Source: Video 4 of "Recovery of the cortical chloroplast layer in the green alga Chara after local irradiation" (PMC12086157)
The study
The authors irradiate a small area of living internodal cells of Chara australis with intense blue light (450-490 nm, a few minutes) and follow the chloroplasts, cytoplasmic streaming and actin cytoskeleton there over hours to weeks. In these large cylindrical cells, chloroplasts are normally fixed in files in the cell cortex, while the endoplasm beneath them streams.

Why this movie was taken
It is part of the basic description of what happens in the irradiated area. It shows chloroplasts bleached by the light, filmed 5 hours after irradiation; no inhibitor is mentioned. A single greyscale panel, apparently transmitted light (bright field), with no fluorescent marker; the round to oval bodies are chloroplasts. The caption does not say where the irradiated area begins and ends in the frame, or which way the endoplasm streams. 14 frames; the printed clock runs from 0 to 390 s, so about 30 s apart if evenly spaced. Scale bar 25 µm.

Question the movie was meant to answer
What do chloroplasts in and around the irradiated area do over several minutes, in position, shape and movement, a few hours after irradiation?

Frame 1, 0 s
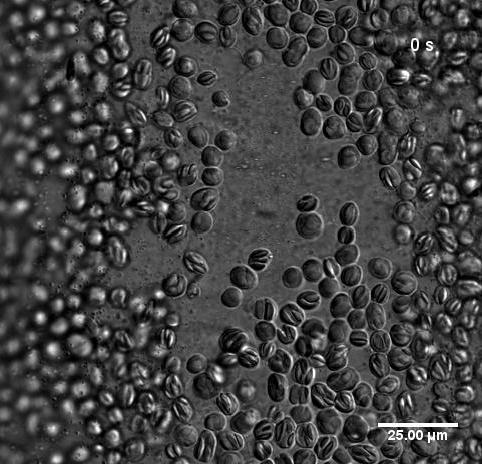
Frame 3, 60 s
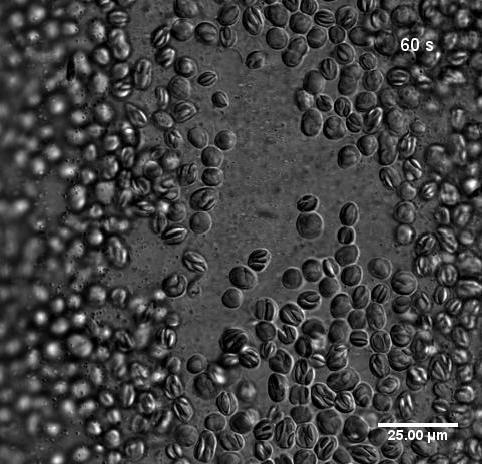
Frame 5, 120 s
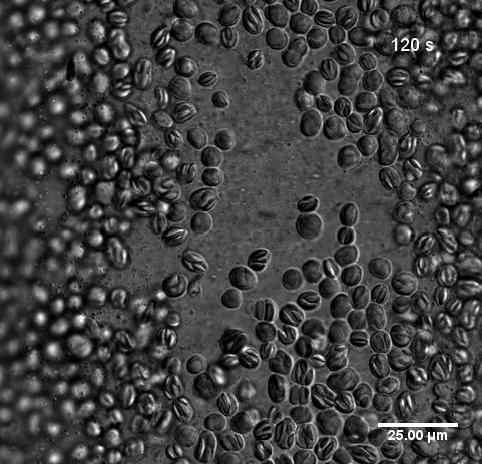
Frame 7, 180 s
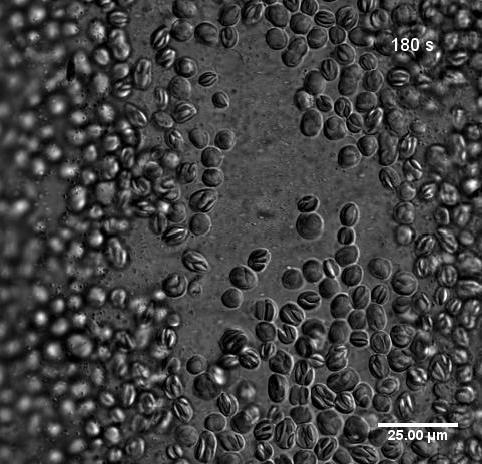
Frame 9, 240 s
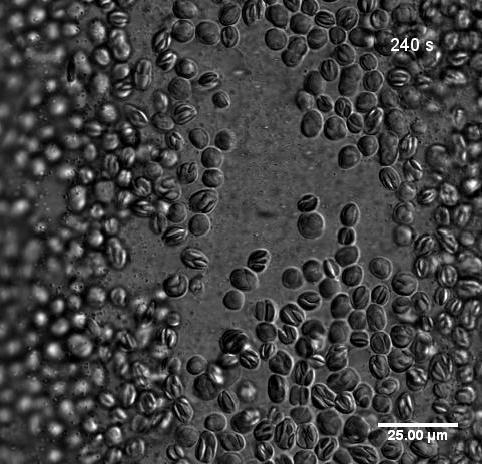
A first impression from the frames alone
An edge chloroplast turns on the spot, then is lost within one 30 s interval. Seen: the chloroplast changes from a round, unstriped profile to a striped oval with little net travel. It is still there at 150 s, missing at 180 s and does not return. Its neighbours stay. Established: bleached Chara chloroplasts are reported to detach and leave with the endoplasm. Inference: attachments fail one after another, leaving a single pivot before release, so turning could be an early sign of detachment hours after irradiation. Sinking out of focus remains possible, and this is one case.

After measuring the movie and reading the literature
Loose chloroplast tips, then vanishes from view
At the edge of a light-damaged patch in a Chara cell, one small chloroplast changes focus and appearance on the spot for 150 seconds and is gone 30 seconds later, but chloroplasts that stay change just as much, and the authors already describe wiggling followed by detachment.

In a Chara internodal cell five hours after intense blue light, chloroplasts surround a bare window in the cortex. One small chloroplast sits alone at its upper edge, beside a pale round body. The first reader saw it turn on the spot and vanish, and suggested turning as an early sign of detachment.

The test that idea needs, a comparison with chloroplasts that stay, came out against it. Of 21 hand-picked stayers, 4 changed their appearance over some 150 s window at least as much as the lost one did; two of these have reliable tracks and two drifted although the bodies visibly change. Only in the shared first 150 s was the lost one the most changed of 22. With one loss, no association can be measured.

The disappearance is real. The body holds its place for 150 s and is gone at 180 s, with background texture there for the remaining 210 s. It is the one clear isolated loss in the frame; the second-largest candidate lies in a cluster that moves and refocuses. Drift is under one pixel per axis.

The turning is less certain. The body goes from blurred to sharp and striped. No in-plane rotation explains the change (match 0.54 to 0.55), and once stripes appear their direction hardly alters. It changed depth, perhaps with a tilt. In the same 30 s gap the chloroplast above shifted about 2.5 um, blurred and reoriented, but stayed.

The best account is that a loosely held chloroplast was carried off by the endoplasm. That is inferred: the departure was not filmed, and no chlorophyll channel shows that it was bleached. It could be a travelling chloroplast that paused, or have sunk: brightness at the old site stays slightly high in all later frames, within the range of empty patches. Failing attachments and a last pivot are untested.

The nearest paper is the source itself. Citing this movie, it says bleached chloroplasts round up, wiggle or tremble, detach and leave; Fig. 3E shows a swollen chloroplast thought about to detach, and cytochalasin D delays detachment. An earlier paper describes mitochondria in such windows wiggling, detaching and leaving. What is left as new is only the timing of one chloroplast's loss.

None of the 5 other movies opened can repeat the test: four last under a minute and one is a z-stack. Fast imaging with chlorophyll signal and depth would be needed.

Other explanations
1. An endoplasmic chloroplast that had paused at the cortex and moved on: about 20%. For: out of the neighbours' focal plane at frame 1; slow discontinuous movement at window cortex is reported (Fig. 4H). Against: stayed at least 150 s.
2. Sank below its old site: about 15%. For: focus was changing; low-pass brightness at the old site is slightly above its ring in all 8 later frames (1.8 to 5.0 at sigma 3; 1.8 to 3.1 at sigma 6). Against: empty window patches span about -4 to +5, and one patch is also mostly positive at sigma 6, so no ghost is shown and none excluded.
3. A local mechanical knock: about 5% as sole cause. For: the neighbour moved in the same interval. Against: no clump seen in frames 6-7.
4. Drift, global refocus or splice: under 1%.
5. Identity swap with the upper neighbour: unlikely; by eye the body in frames 8-14 has the neighbour's size.

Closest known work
PMC12086157 (opened; nearest, the source): same cell type, treatment and movie; wiggling, then detachment, then removal with the endoplasm. Left over: only the timing of this one chloroplast, and no support here for turning as a predictor.
PMC4493373 (opened, passages): same irradiation method; bleached chloroplasts detach within 2 h and are carried off; mitochondria in windows wiggle, often detach and leave. Differs: wiggle-then-leave is described for mitochondria.
Jarosch 1956 and Wasteneys et al. 1996 (not opened; as cited in the source): active, myosin-dependent rotation of chloroplasts with actin rings. Differs: not described there as a step before release.

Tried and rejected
Drift, refocus and splice check. Automatic detection of 246 sites included empty background, so its ranking (target 52 of 246) was discarded. Replaced by 21 stayers picked by eye, not a random sample. First segmentation overestimated area; only gradient and stripe values used. In-plane rotation search found no explaining angle. Tracks of the upper neighbour and one left-cluster body drifted; without them the count is 2 of 19 stayers. The texture-loss search also flagged one site in the moving left cluster. Ghost test inconclusive. Streaming direction cannot be read at 30 s intervals.

